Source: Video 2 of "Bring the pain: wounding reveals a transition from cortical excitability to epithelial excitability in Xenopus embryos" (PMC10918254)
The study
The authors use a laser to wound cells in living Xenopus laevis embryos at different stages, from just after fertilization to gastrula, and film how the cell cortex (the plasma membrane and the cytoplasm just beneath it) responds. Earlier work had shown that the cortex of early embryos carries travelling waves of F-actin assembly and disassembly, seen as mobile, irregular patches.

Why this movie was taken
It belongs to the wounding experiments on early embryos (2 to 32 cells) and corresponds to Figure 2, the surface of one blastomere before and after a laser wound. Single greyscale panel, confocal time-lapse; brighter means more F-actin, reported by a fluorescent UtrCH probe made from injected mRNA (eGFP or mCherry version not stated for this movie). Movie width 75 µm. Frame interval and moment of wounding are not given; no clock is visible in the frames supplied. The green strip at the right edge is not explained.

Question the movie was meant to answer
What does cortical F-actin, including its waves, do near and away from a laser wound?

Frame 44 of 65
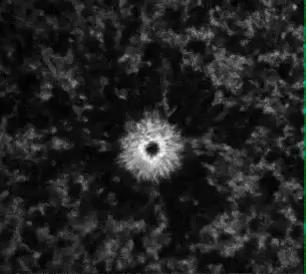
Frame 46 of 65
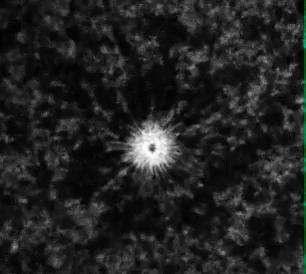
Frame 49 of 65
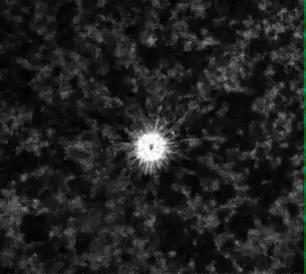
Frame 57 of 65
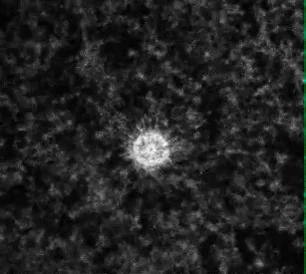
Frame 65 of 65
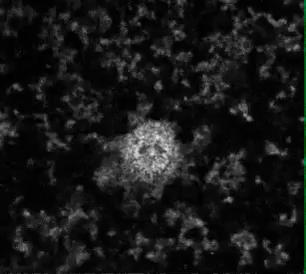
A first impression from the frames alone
The plug springs open to nearly the collar's earlier size and pushes neighbouring cortex outward. Seen: after shrinking to 8-9 µm the plug widens to about 14 µm by frame 65, close to the roughly 16 µm collar of frame 44, and nearby patches move outward by up to nearly 1 µm per step. No hole reopens. Inference: the contracted network may store strain that is released when contractility drops, so repair would include a relaxation stage. Growth by new assembly at the edge is the main alternative.

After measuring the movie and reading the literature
Healed wound patch widens as surrounding flow reverses
In the one frog-embryo wound that could be followed, a few minutes after closure the cell's actin skin around it switched from flowing inward to flowing slowly outward, while the dense patch lost actin in its centre and gained it at its rim.

First the limits. This is one wound of one that could be followed after closure. Tension, myosin, photoactivated marks and a z-stack, which the cause needs, are not available; the cause is untested.

When a frog blastomere is wounded, actin gathers round the hole, contracts it shut and drags cortex inward. The first reader saw the plug widen again and suggested stored strain springing back.

The widening is there. At a fixed grey level it goes from 10.8 to 14.1 µm, against 14.7 µm in frame 44. It is gradual, from about frame 52, and the brightest zone shrinks meanwhile. The late jump in half-maximum width partly reflects the fading centre.

Movie 2 is mostly blended frames, and proved to be a crop of Movie 3: six of six frames match wound 1 at correlation 0.98. Motion was therefore measured in Movie 3, which adds time resolution but no replicate.

Three steps follow. Outside cortex still arrives while the core loosens. Flow outside stops. Then, from about Movie 2 frame 59, cortex at 8-12 µm moves outward, about 0.4-0.6 µm per four Movie 3 frames, more than around any of 30 random centres in both windows. Patches that keep their texture move outward in 16 of 16 ring-windows, 12 of them in the top two against the controls, which speaks against waves as a mimic. A cruder single-jump match did not show it; its scatter was as large as the effect. Steps of 1 µm are not borne out.

Does the plug spring open? Early core spreading could include recoil. But in the claimed window the ring at 6 µm soon stops, while the 5-8 µm annulus rises from 8,300 to 12,214 units where flow predicts 6,968, and no flow strength from zero to three-fold predicts more than 8,542. Signal within 10 µm holds at 1.05 while 100 random discs fall to 0.61. The core dims more than flow predicts, though the budget is unreliable near the centre. The fitting account is remodelling: core loss, rim gain and reversed flow. Focus could distort brightness, and the whole cortex is dimming, so a cell-cycle trigger remains open.

The source text read and the movie legends do not mention it, but the kymographs in Figures 2B and 3B plot it. The nearest paper opened, a review, recognises a post-closure remodelling phase of unknown mechanism. What is left as new is the flow reversal with core-to-rim exchange, in one wound; key older frog papers could not be read.

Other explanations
1. Elastic spring-back of stored strain. FOR: core texture expands about 1.3-fold between Movie 2 frames 54 and 59, and cortex out to 12 µm moves outward, wound-centred. AGAINST: that core expansion precedes the claimed window; in it the 6 µm ring stops (+0.06, 11 of 30 controls as large) and the annulus gains actin instead of diluting. Tension was never measured. As main cause 0.15; as contributor plausible, especially for the core.
2. Edge growth only, no transport. FOR: annulus gain, interior scale 0.96-1.02 after frame 59, single-jump match without outward motion. AGAINST: persistent patches at 8-12 µm move outward. 0.13.
3. Actin waves leaving the plug, mimicking motion. FOR: waves are present and bright patches touch the plug at the end. AGAINST: texture-preserving patches move too, and wave cortex elsewhere averages zero. 0.07.
4. Focus or dome shape. FOR: single plane; field median falls 26 to 11; could brighten the rim. AGAINST: fine texture stays sharp, no magnification elsewhere. 0.06 as sole cause.
5. Cell-cycle change of the cortex: random discs lose 39 % of signal in 51-62, so the whole cortex is changing and this could be the trigger. No global expansion. 0.04 as sole cause; untested as trigger.
6. Wound 2 of Movie 3: the reversal starts at frame 51, well before wound 2 is seen (frame 66); its exact firing frame was not determined, so windows after 59 carry less weight.

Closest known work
Nearest opened: PMC9497110 (review). Same: after closure a separate remodelling phase dismantles the ring and restores cortex, 15-30 min in Drosophila, mechanism largely unknown. Left as new: outward reversal of cortical flow, core loss with rim gain, in a frog embryo (1 wound).
PMC7758051 (opened, passages): Drosophila; four phases, remodelling mechanism 'not yet delineated'; its wound expansion comes before closure.
PMC10918254 (source, opened): closure and inward flow described; re-widening only plotted.
PMC6636100 (abstract only): late F-actin enrichment in HeLa wounds.
Clark 2009, Mandato and Bement 2001, Benink and Bement 2005 were not returned by the searches and not read, so the frog literature is incompletely checked.

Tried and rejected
Half-maximum width alone (inflated by the fading centre). Flow on blended Movie 2. Plug scale fit: useful for the core, weak at 5-10 µm. Movie 3 as a replicate: same wound. First registration script gave no output. Single-jump texture match: scatter about 0.5 µm, search range smaller than the closing motion, did not show the reversal; replaced by chained tracking with random controls and a persistence filter. Limits of the actin budget: it fails in the innermost bins during closure and core spread (predicts 441 against 199, and 96 against 218), and overpredicts the 5-8 µm annulus in 39-47 and 47-51 (9,451 against 8,062; 9,516 against 8,300); so core numbers are rough, while the error at the rim before the reversal has the opposite sign to the later gain. Synthetic test: 73-87% of an imposed 0.15 µm motion recovered beyond 4 µm, 40-67% nearer the centre, by comparison with the ring value. Pre-wound flow at this site once ranked 1 of 60, so single windows should not be overread. My first version said the centre loses twice what flow would remove; that was wrong and is withdrawn.

